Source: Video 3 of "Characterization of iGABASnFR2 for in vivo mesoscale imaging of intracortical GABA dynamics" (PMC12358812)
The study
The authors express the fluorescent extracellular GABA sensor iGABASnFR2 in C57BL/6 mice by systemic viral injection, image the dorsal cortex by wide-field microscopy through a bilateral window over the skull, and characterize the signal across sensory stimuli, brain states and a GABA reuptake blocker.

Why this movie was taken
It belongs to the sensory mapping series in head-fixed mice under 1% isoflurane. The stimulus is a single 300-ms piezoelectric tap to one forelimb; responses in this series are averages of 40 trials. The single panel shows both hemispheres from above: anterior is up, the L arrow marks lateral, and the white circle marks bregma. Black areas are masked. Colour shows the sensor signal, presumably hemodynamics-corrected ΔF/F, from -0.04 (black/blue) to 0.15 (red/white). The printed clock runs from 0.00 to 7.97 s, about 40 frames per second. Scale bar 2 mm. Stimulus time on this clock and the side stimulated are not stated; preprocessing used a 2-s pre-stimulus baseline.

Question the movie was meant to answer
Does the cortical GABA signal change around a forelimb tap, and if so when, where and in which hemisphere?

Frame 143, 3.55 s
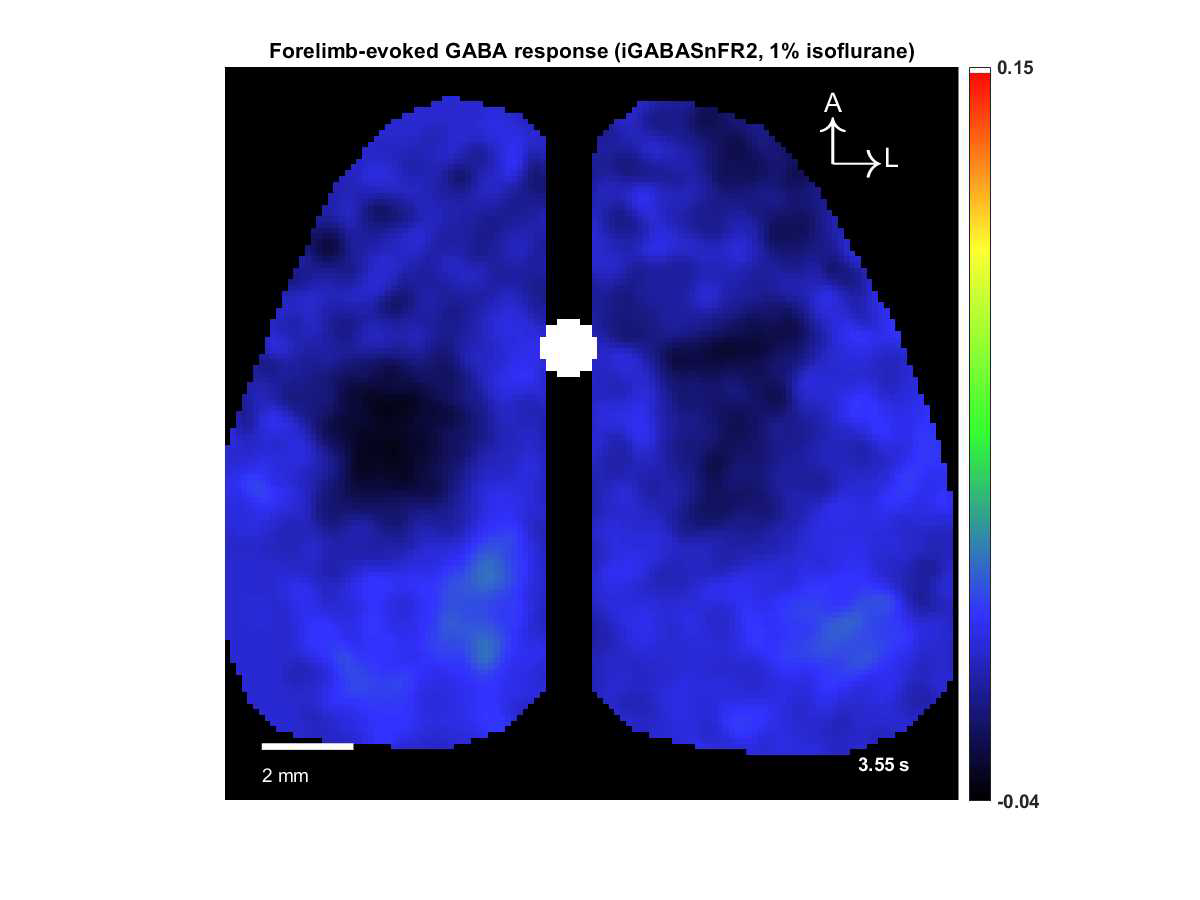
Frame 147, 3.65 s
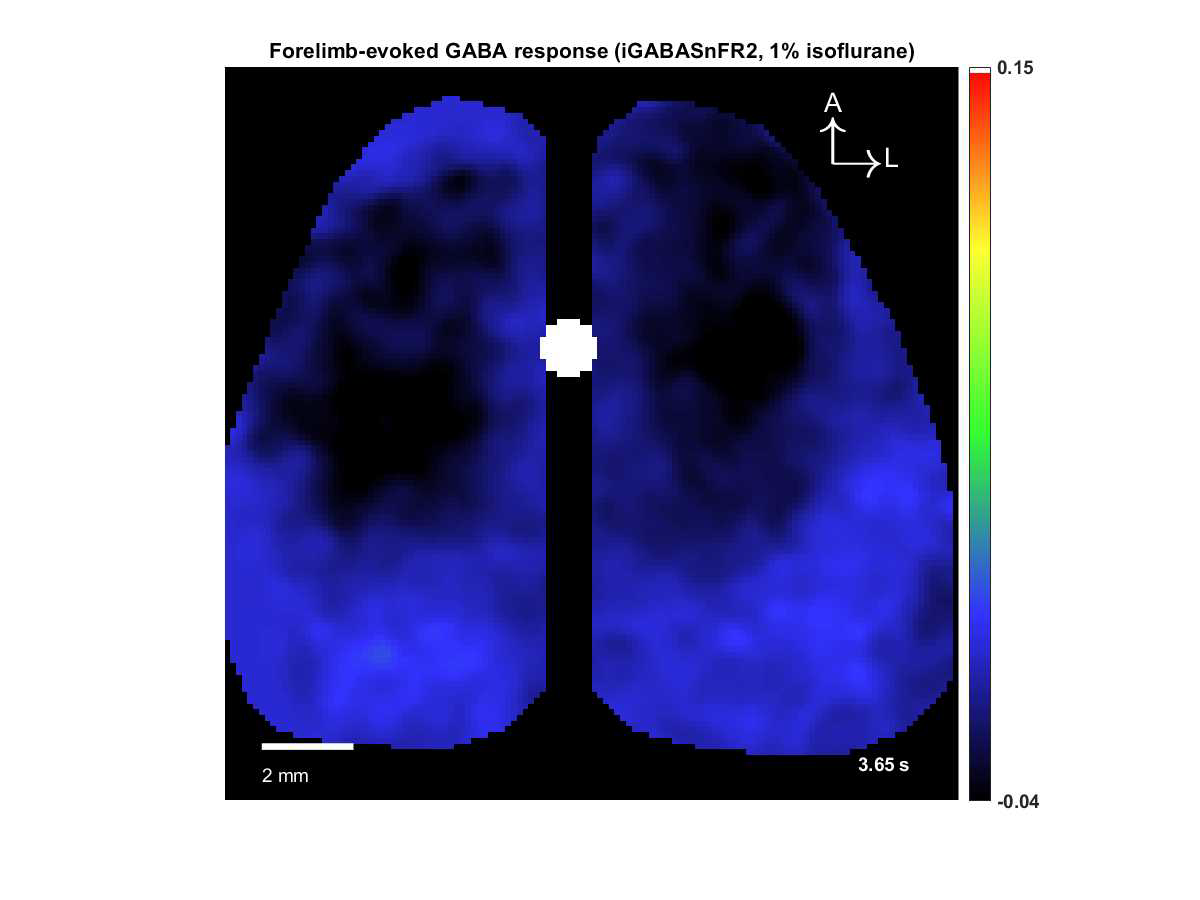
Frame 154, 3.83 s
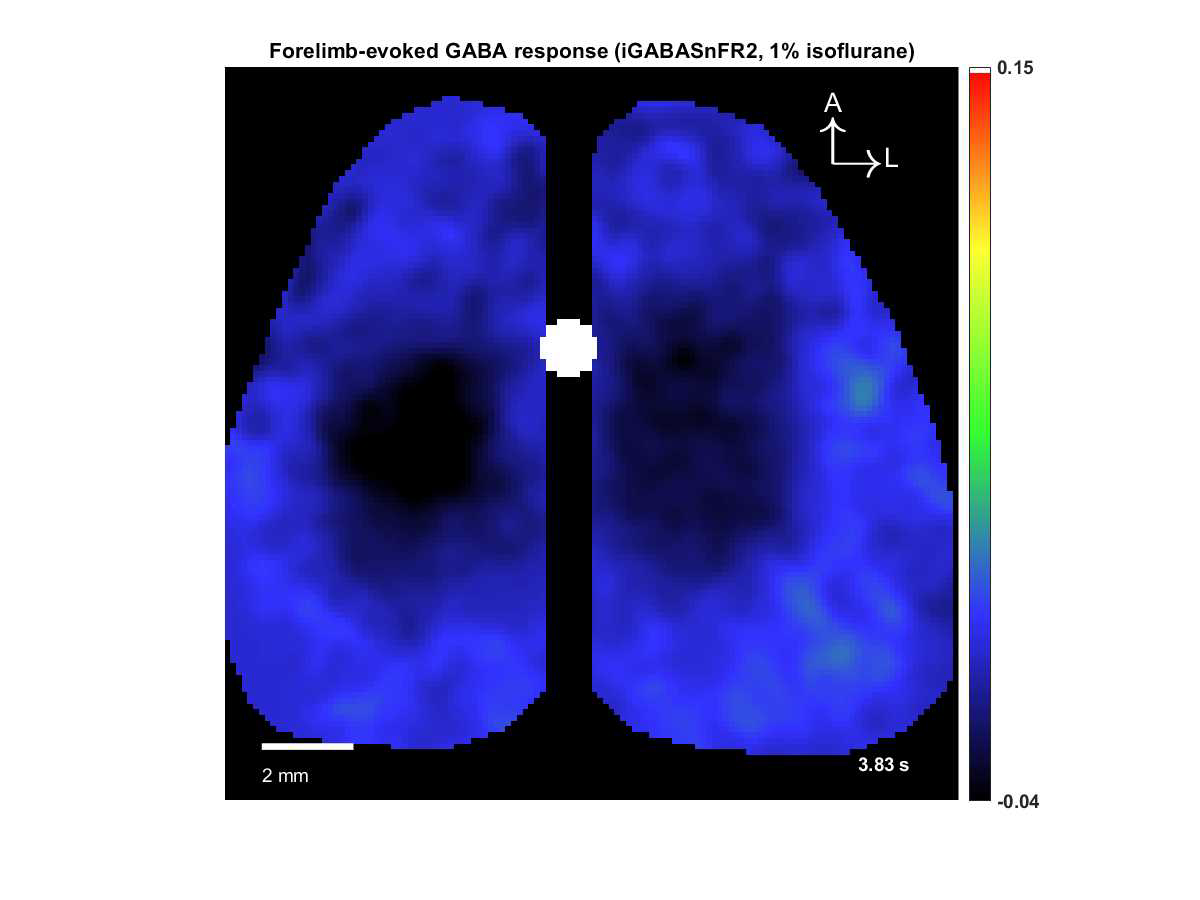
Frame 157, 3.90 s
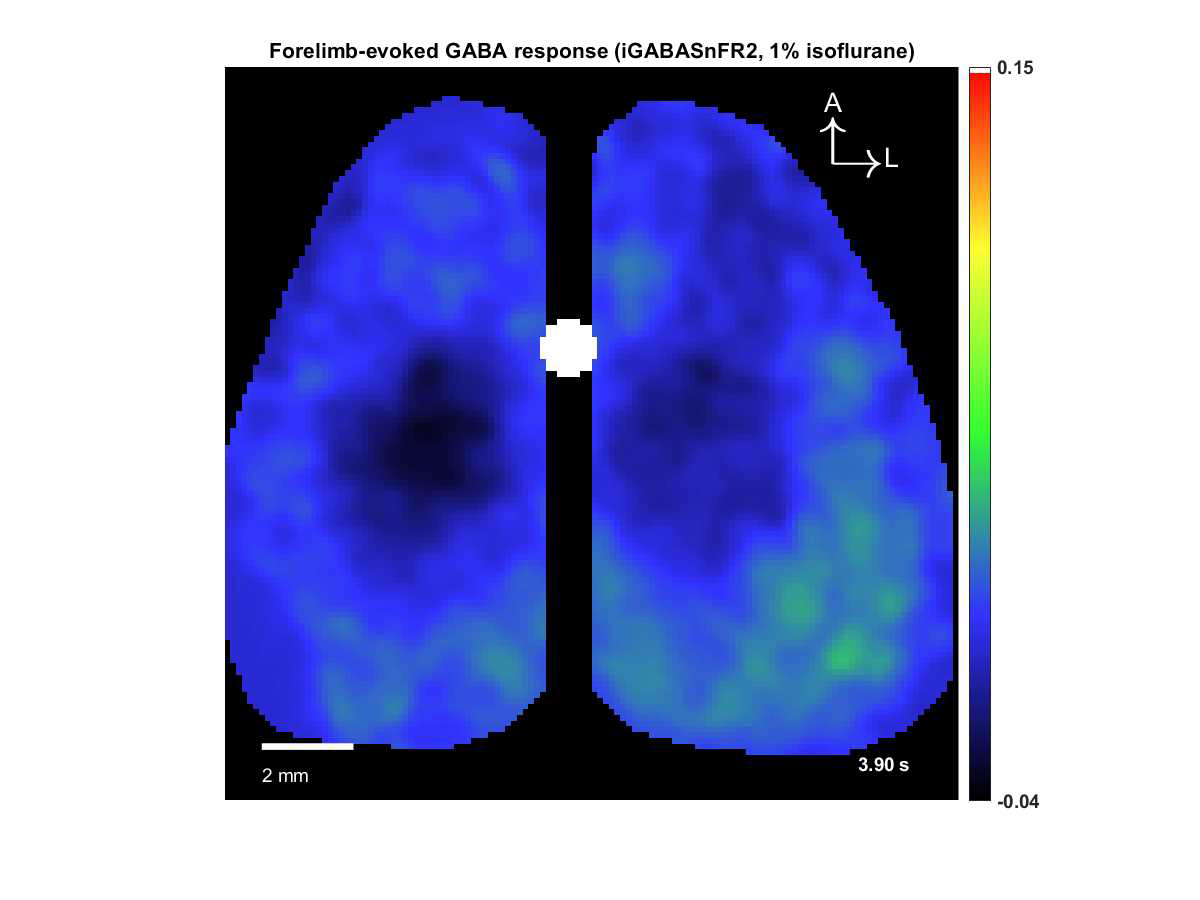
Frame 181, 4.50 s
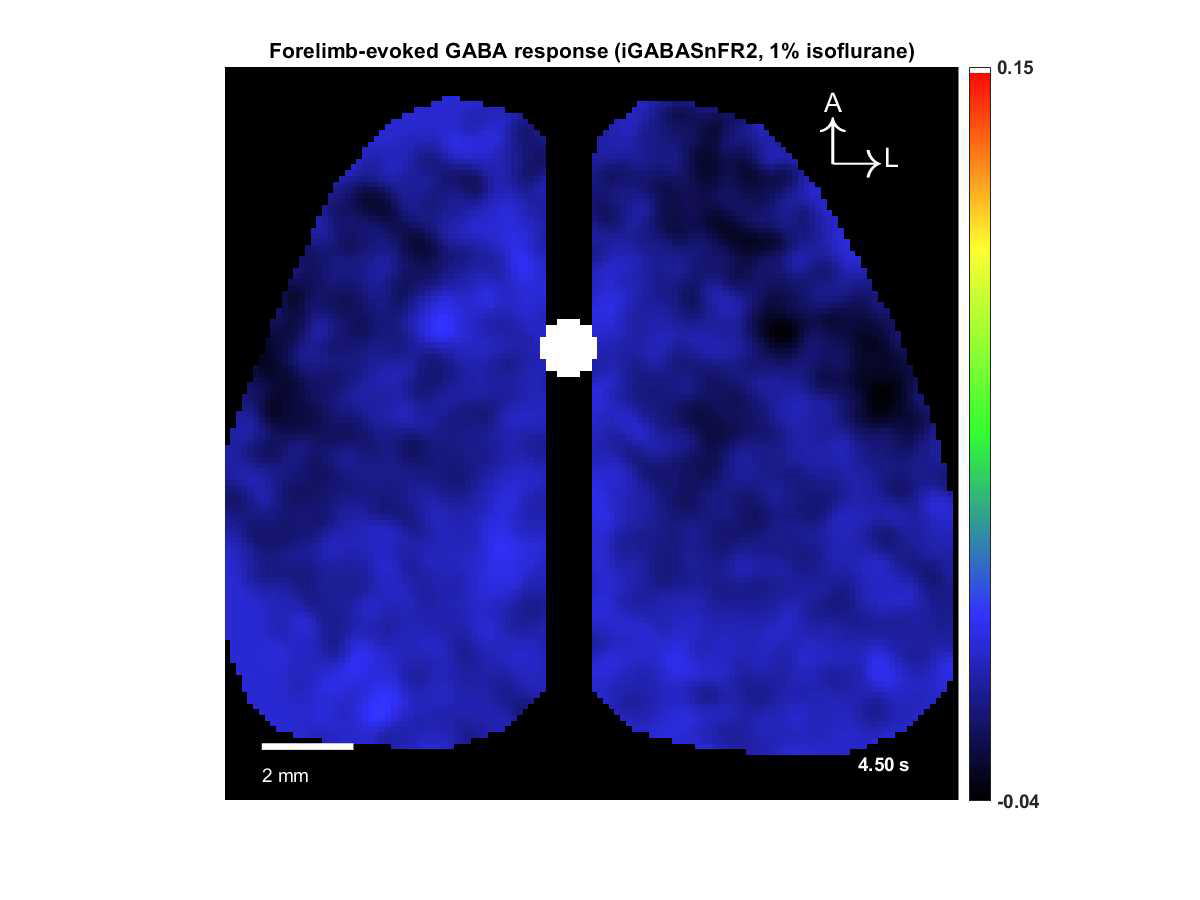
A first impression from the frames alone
The weaker left response is followed by an earlier and longer-lasting undershoot, centred on its own evoked focus. Seen: by 3.55 s the left territory already has a compact near-floor core where its focus had been, while the right shows only a thin band and diffuse dimming. At 3.83 s the left core is still at the -0.04 floor while the right has begun lifting. The left GABA rise was only about 0.07, against 0.11-0.12 on the right. Inference: undershoot does not scale with release, so simple depletion or uptake overshoot fits poorly. Ipsilateral cortex may enter a stronger post-stimulus silence, or GABA may last longer on the right and mask an equal negative component. Side-dependent undercorrected haemoglobin could also contribute. Clipping at the scale floor prevents a true depth comparison.

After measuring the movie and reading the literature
GABA dips sooner, longer on weaker side
In one averaged movie of an anesthetized mouse, the GABA signal after a forelimb tap fell below its starting level slightly sooner and recovered later in the weaker-responding half of the brain, but the published six-mouse averages do not show this imbalance.

A side-specific dip would need unclipped traces, single trials and the other limb tapped. None can be had from these files. The one group test available, the paper's six-mouse traces, goes against it: the forelimb dip is deeper on the contralateral side, about 0.38 of peak on both sides by my reading, and not earlier on the ipsilateral side.

What is seen: in this one movie a tap at 3.0-3.3 s raises the GABA signal to 0.099 in the right limb cortex and 0.060 in the left. The left crosses zero at 3.400 s, the right at 3.475 s. The left stays below -0.02 until 3.925 s, the right until 3.825 s. The order survives changes of region size and baseline, with an onset gap of 25-75 ms on the later baseline. Both sides hit the scale floor, so depth is unknown.

The joint dip exceeds the movie's other troughs. The side difference is marginal: the late part lies at the 4.6% level, the whole window lies inside the pre-tap range, and other troughs lean either way. The right also catches up, reaching its minimum first, and peak floor areas are equal. In 3 of 3 other movies the weaker left focus crosses zero first, in one by a single frame. Longer floor time is clear in 2 of 3, and other sites reverse the order. The masks suggest one mouse and the stronger side is always the right.

Within each hemisphere the dip scales with the peak (r -0.73 and -0.64), against the reader's inference, although the left is lower at matched peak.

My preferred account, about even odds, is a bilateral fall after the response with a larger, later-ending rise on the right. Slice work shows slower GABA clearance at higher load (PMC13735383), but half-decay differs here by one frame only. A positive wave, stronger on the right, coincides with the right recovery. The mechanism is untested. Chance residual activity is the main rival, at about 30%.

The paper's Fig. 2a(iii) shows the left core darkening first at 450 ms; I found no comment on it in the passages read. The GFP control does not dip but does not separate the sides. The nearest known result is an ipsilateral-dominant hyperpolarisation in voltage imaging (PMC6086870). What is left as new is a similar lean in one GABA movie.

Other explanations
1. Residual spontaneous slow activity in one 40-trial average: the dip is evoked, the side difference chance. About 30%. For: other troughs lean either way by a similar amount; late L-R at 4.6%; whole-window L-R inside the pre-tap range; group traces lack it. Against: zero-crossing order in three other movies, probably the same mouse; mirror-point comparison.

2. Side-dependent haemoglobin undercorrection or a fixed left-hemisphere bias. About 10%. For: pixel-wise regression; right is always the stronger side; left lower before the tap in the whisker movie. Against: cpSFGFP forelimb group trace does not dip, but it is plotted on a coarse scale and without side, so it does not test the asymmetry.

3. Stronger ipsilateral silence, a true side effect. About 8%. For: ipsilateral-dominant hyperpolarisation for whisker air puff; left lower at matched peak. Against: the group forelimb dip is deeper contralaterally and the ipsilateral trace crosses zero later (about 0.48 vs 0.40-0.43 s by eye).

4. Filter ringing. About 2%. A 0.1-5 Hz zero-phase filter gives about -0.006 after a 0.1 peak and an equal dip before it. The filter actually used for the movie is not stated; a 0.5 Hz low cut would give -0.02, but with the same dip before the tap.

5. Display clipping prevents any depth claim but does not create timing differences measured at -0.02.

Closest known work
Nearest: PMC6086870 (opened by passages). Bihemispheric genetically encoded voltage imaging, whisker air puff in mice: depolarisation, then hyperpolarisation that dominates in ipsilateral facial somatosensory cortex. Same: rise then fall on both sides with ipsilateral emphasis. Differs: voltage, whisker, waking states. Left as new: only that a GABA signal shows a similar lean after a forelimb tap, in 1 movie, unconfirmed by the group.

PMC12358812 (source, opened): plots the undershoot on both sides, n=6; deeper contralaterally and not earlier ipsilaterally.

PMC3400596 (opened by passages): voltage dye, rat paws; ipsilateral response smaller and later, with a posterior focus, as the left focus here. No undershoot asymmetry in passages read.

PMC13735383 (opened by passages): GABA sensor in slices; decay slows with GABA load. No undershoot in passages.

PMC12999171 and PMC6814845, opened by passages: sensor paper and voltage limb maps; no undershoot asymmetry in passages.

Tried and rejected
Clipping as cause of the timing gap: rejected, thresholds above floor show it. Frame duplication: none. Baseline offset: shrinks the onset gap to 25-75 ms, does not remove the late difference. ROI size: no effect on order. Filter ringing: too small for 0.1-5 Hz and symmetric in time. Undershoot independent of release: rejected within hemispheres and in group traces. Whole-hemisphere offset: about 0.005 at 3.75-3.95 s, explains part. Depth comparison: impossible. Not run: single trials, reflectance channel, other limb; the data are not in the files.

